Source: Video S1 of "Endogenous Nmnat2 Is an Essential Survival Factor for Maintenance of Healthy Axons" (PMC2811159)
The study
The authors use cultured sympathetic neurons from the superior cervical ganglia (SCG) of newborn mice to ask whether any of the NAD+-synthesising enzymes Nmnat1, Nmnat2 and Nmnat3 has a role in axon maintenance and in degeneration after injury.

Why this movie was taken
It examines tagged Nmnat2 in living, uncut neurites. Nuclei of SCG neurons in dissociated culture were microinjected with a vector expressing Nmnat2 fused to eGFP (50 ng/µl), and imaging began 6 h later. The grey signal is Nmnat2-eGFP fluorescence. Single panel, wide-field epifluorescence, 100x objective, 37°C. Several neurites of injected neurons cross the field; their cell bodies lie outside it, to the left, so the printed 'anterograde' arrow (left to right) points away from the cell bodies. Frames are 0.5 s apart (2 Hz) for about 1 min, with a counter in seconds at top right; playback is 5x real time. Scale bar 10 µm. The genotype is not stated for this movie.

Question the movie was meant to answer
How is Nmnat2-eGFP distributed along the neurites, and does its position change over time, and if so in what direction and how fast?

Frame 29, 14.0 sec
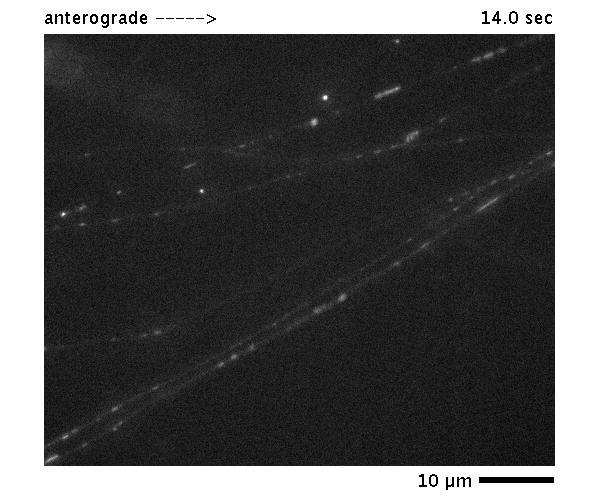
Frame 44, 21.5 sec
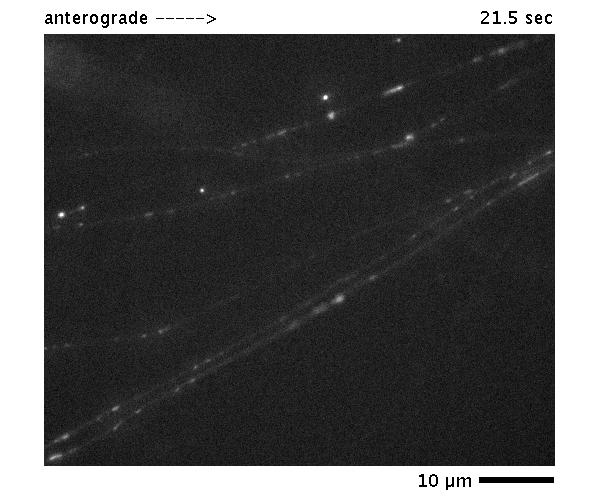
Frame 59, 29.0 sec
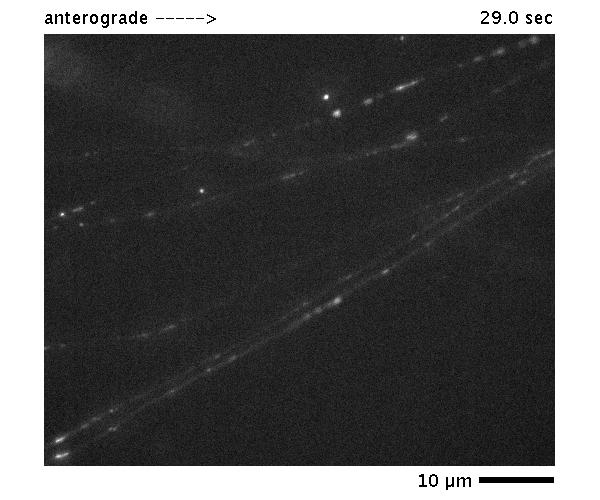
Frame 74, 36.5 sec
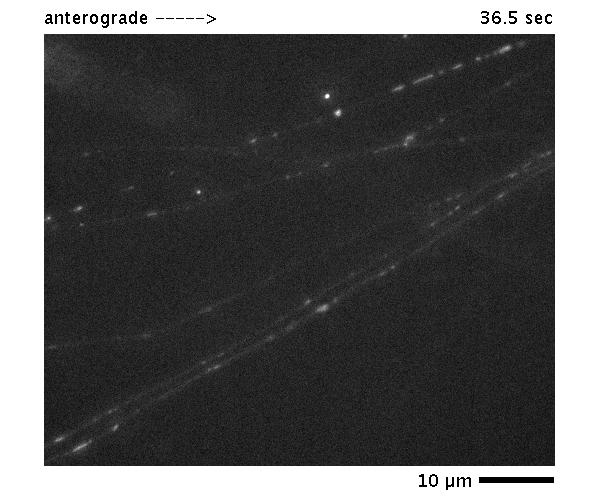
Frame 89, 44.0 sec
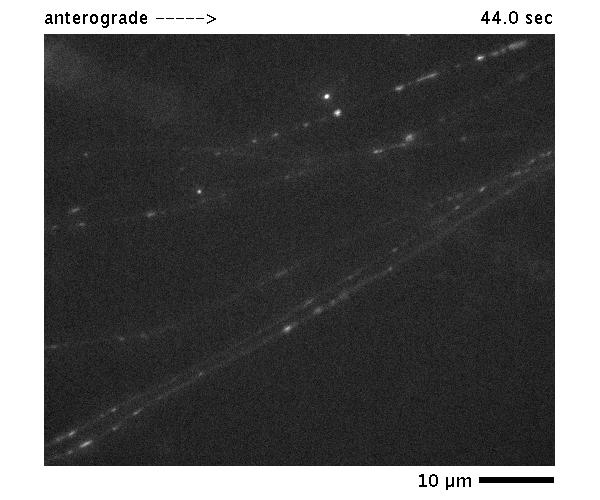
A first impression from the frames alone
One carrier lingers at a probable branch point before running along one path, while a later punctum passes the same place at speed and takes the other. Seen: the middle-left carrier creeps toward this bend and stays close to it from about 10 to 29 s, then speeds up along the visible neurite. Near 45.5 s a fast punctum leaves the visible line at about the same place and keeps about 2.5 µm/s across apparently empty space, later crossing the lower bundle. Inference: this may be an axonal branch where individual Nmnat2 carriers are routed differently and can hesitate. Established: microtubules are often rearranged at branch points and cargo can pause there. If Nmnat2 delivery is divided at branches, branches could differ in NAD+ supply, but that is speculation.

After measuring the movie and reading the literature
Two Nmnat2 carriers part ways at a fork
In one movie, one glowing Nmnat2 particle stays on a visible nerve fibre and one later particle leaves it along a barely visible path, but nothing shows whether this is a true branch or two touching fibres, and the first particle's long stop resembles stops seen elsewhere in the field.

What is missing comes first. No fill shows whether this fork is a branch, and there is one fork, one carrier on the visible path and one punctum on the faint path, in one movie. Routing and hesitation at branches are therefore untested.

The two journeys are real. A small bright Nmnat2-eGFP punctum enters at about 39 s, follows the middle-left neurite, slows for a second, and leaves the line at 45-45.5 s. It moves at 2.64 µm/s to the lower bundle, crosses both neurites and continues at 2.59 µm/s. Its route is not empty: frames averaged before its arrival show a faint process on both sides of the bundle, although the junction itself is not resolved. Two weaker signals on that route slightly exceed the null, so the punctum is the only convincing traveller, not provably the only one.

An earlier, larger carrier creeps into the region, nearly stops from 16 to 28 s, then runs along the visible neurite at about 1-1.6 µm/s. The stop lies about 2 µm past the separation. The carrier nearly stops again at the end of the movie, for at least 9.5 s, where no side process is resolved. Kymographs of four other neurites show three run-stop-run events of about 7-17 s; one is clearly away from other fibres, two are near converging fibres. A stop of this kind is therefore not special to the fork, but it is the carrier's longest completed stop, so a local cause is not excluded.

Branch or bundle? Sharing one optically single line fits a branch. Against it, this field contains a faint fibre that meets another neurite and leaves it again, looking just like a branch, and the authors say these neurites bundle. Just before the fork the punctum lies 0.13-0.25 µm towards its exit side in five of six frames, while the carrier lies on or slightly to the other side in eight of eight fits. Two touching fibres would explain that, but so would two tracks within one axon; and at x104 the punctum is on the line. Shaft brightness did not decide. I infer separating axons at about 57% and a branch at about 38%.

The source paper plots only the bottom axon and does not mention the fork. Vesicles turning, pausing or going straight at a proven branch are already counted in C. elegans, and Nmnat2 transport in these neurons is already measured. What is left is a single possible example for one cargo. Nothing here bears on NAD+ supply to branches.

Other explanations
(1) Genuine branch with carriers entering different daughters, about 38%. For: both movers share one optically single line over x105-140 (about 5 µm), and the punctum follows that line from the image edge (about 12 µm); persistent spot at x145. Against: bundled fibres look the same; precedent in the field; two-lane offset. Not decisive: proximal shaft signal 21-25 units, distal visible 18-27.
(2) Separate process crossing at the bend, about 4%. Against: punctum follows the visible line from the edge; no ridge continues the faint path separately to the left.
(3) Debris or linking error, about 1%. Against: near-constant speed along a pre-existing ridge on both sides of the bundle.
Separate question, stop caused by a branch: about 10%. For: it is the carrier's longest completed stop and lies at the bend, close to the fork. Against: it lies about 2 µm past the separation; the same carrier nearly stops again at x~315; similar stops occur on other neurites. With one carrier, no pause rate can be compared.

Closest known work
Nearest, PMC11234195 (passages opened): at a known C. elegans PLM branch point, anterograde vesicle precursors turn (~40-50%), pause (~40%) or go straight (~10%). Same: carriers pause or take different routes at a fork. Differs: proven branch, hundreds of vesicles. Left as new here: only one unproven fork, one Nmnat2 carrier per route.
PMC5132087 (passages opened): NMNAT2-mCherry in SCG axons, average anterograde 1.21, maximal 1.87±0.08 µm/s; BACE1 maximal 2.45. Same cargo and cells; one particle at 2.6 is fast beside these means but not shown to be exceptional.
PMC3627647 (passages opened; abstract): Nmnat2 on Golgi-derived vesicles in SCG neurites; keyword 'branch' returned no branch-routing passage.
PMC8916118 (passages opened): organelles concentrate at axon branch points; cryo-tomography, no routing.
PMC6133550 (abstract only): MAP7, axon branching and organelle transport.

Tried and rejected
Shaft brightness as a branch-versus-bundle test: too variable. Spot width as a depth test: no change at the fork, not decisive. Ridge search for a separate process left of the bend: none, but a touching fibre would be invisible. Earlier carrier-offset comparison used a late reference line and so mixed in drift; repeated with an earlier line, which keeps the two-lane separation but still does not separate two fibres from two tracks in one axon. Other neurites' stops were counted by eye and two of three lie near converging fibres. Search for other faint-path movers: two weak values above the nulls, not convincing. Track at f111-113 unreliable.

